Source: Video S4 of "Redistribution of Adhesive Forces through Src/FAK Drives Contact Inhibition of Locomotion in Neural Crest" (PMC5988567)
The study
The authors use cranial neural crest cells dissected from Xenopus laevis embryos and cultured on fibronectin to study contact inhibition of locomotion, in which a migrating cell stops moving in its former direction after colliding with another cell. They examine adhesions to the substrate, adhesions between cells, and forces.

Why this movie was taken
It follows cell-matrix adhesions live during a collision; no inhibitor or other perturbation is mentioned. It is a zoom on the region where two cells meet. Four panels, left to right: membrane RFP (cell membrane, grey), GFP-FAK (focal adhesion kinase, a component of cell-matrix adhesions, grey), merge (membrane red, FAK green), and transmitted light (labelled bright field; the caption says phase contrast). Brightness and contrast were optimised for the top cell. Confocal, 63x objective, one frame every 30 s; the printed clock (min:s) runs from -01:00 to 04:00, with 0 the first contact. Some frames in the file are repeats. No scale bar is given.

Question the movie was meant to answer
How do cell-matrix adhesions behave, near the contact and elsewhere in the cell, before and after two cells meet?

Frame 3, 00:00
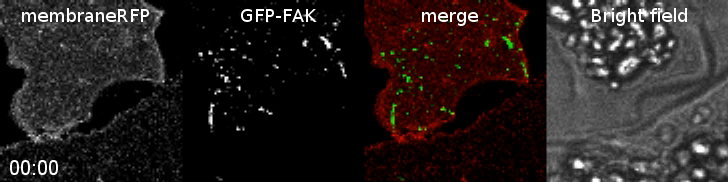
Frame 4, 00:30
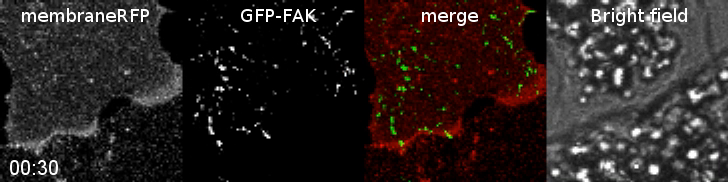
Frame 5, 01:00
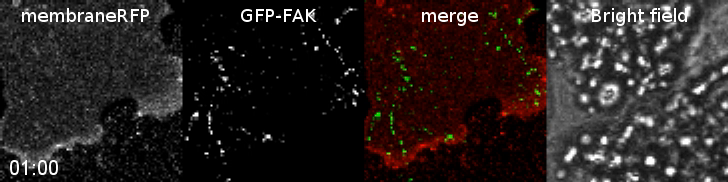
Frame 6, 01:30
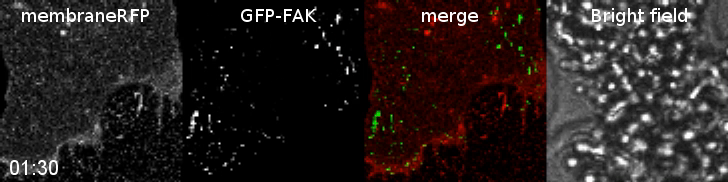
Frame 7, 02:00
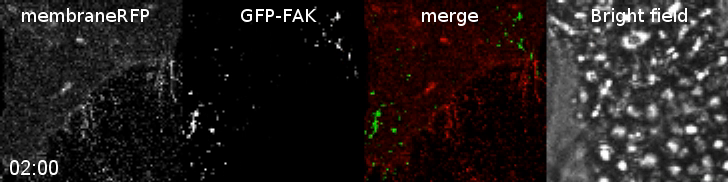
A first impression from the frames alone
Matrix adhesions are lost from the contact edge before that edge moves back. Seen: GFP-FAK clusters lie close behind the inner side at 00:30. They shrink to small puncta by 01:30 while the membrane RFP edge stays in place, and nearly vanish when the edge withdraws at 02:00. They are not rebuilt by 04:00. Also seen: new clusters still assemble near the contact at 00:30-01:00, so touch does not switch adhesion off at once. Inference: after a delay of about a minute, contact starts a local disassembly step that precedes and may permit retraction. If tension simply tore the edge off, adhesions and edge should go together. The simultaneous growth of a flank cluster argues against bleaching as the whole cause.

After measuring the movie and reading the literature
Grip fades before contact edge pulls back
In one colliding neural crest cell, the spots that grip the surface along one stretch of the contact lose about half their signal in the 30 seconds before that edge moves; the paper already reports the loss, and one movie cannot show whether the short lead is general or matters.

What could not be tested comes first. The claim needs many collisions, faster imaging and a non-contact retraction; these files hold one unperturbed collision with FAK. The one specificity test possible inside the movie came out against the claim.

A cell crawling on fibronectin holds on through cell-matrix adhesions, marked here by FAK. The first reader saw them fade at the inner side of a lobe touching a neighbour before that edge pulled back.

The observation holds at that site, in this one cell. The file is an 11-frame sequence shown twice, the second time with the authors' marks. FAK in a fixed window rises from 5 to 53 in the 30 s after touch, is 46 at 1:00 and 24 at 1:30. On 4 of 4 rays the edge moves one pixel or less between 1:00 and 1:30; by 2:00 it has withdrawn 18-19 pixels on three and 7 on the one crossing retraction fibres. About half the signal is lost with the edge still, the rest with the withdrawal. A band following the edge shows no rebuilding by 4:00.

The interpretation is weaker. From 1:00 to 1:30 the inner window keeps 53% of its signal and the median window 55%. Interior adhesions had been declining since before touch, and the lobe tip, also facing the neighbour, loses none in that interval. At the right lobe one ray withdraws as FAK falls; another suggests a lead but its fit is unreliable. Ordinary turnover behind a stalled lamella may give much of the early loss. In favour of a regional effect, flank and upper-right FAK rise in the same interval, so bleaching is not the whole cause; the display is clipped, so 'gone' means below black. Tension could also shrink adhesions before an edge yields (inference). That loss permits retraction is untested.

No other opened movie repeats it (0 of 5 could); with FAK inhibited all FAK signal declines. Contact specificity rests on the paper: the fall in 15 cells, faster disassembly at contact, and no fall with N-cadherin blocked.

The paper reports the finding. The Video S4 legend states loss from 30 s with peripheral persistence; the arrowhead marks this site; Figure 2 uses this collision; the Discussion puts adhesion loss before tension transfer and separation. A review traces the question to Harris and to Abercrombie and Dunn. Only the local edge-against-FAK comparison is left, at one site: probability 0.1 as a real, general, new feature.

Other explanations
(a) Ordinary turnover of adhesions behind a lamella that has stopped advancing. For: interior adhesions decline from -0:30 and in similar proportion at 1:00-1:30, and the edge is stalled then. Against: the paper's faster disassembly at contact and N-cadherin block. 45% as a substantial contributor. (b) Bleaching, focus change or display clipping exaggerating the fall. For: RFP core halves, FAK panel clipped. Against: flank and upper-right FAK rise in the same interval. 25% as a contributor, under 5% as whole cause. (c) Tension peels adhesions and edge together. For: ray E of the right lobe is synchronous and the second half of the inner loss coincides with withdrawal; tension could also shrink adhesions before the edge yields, so a lag does not exclude it. Against: edge still on 4 of 4 inner rays during half of the loss. 25%. (d) The neighbour slides under the lobe and lifts it off the substrate. Not tested: the neighbour is dim. 15%.

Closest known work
Nearest: PMC5988567 (source, opened): same collision, same site, same delay, early rise, flank persistence and role in separation. Left over: only the local comparison of edge position with FAK, at one site. PMC4761371 (review, opened): cites Harris 1973 for lamellar adhesions detaching on collision, tension and then separation, and Abercrombie & Dunn 1975 for adhesions persisting while the lamella contracts; I read neither original. PMC4552721 (passages read): Xenopus neural crest, adhesions polarised to the free edge and forces redistributed; no timed local loss in passages read. PMC4398973 (passages read): Drosophila haemocytes, lamellar tension then synchronous retraction, with Zyxin at the cell-cell contact; not matrix adhesion loss.

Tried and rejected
Whole-cell RFP mask: fails on retraction fibres and the clock at 1:30-2:00; replaced for the edge by ray step fits. Row-run edge finder: unstable once the rim dims. Object survival: too few objects at the inner side (2 of 3, 1 of 2, 0 of 3 from 0:30 on). mmc10 as a control: general FAK decline makes it uninformative. Tip ray: fit fails at 1:30. Ray F: 83, 78, 60 at 1:00-2:00 would favour a lead but jumps elsewhere, so reported and not relied on. Right lobe as a clean counterexample (my first version): weakened, since only ray E is synchronous. Fixed window after 2:00: largely outside the cell, so not used for 'not rebuilt'.

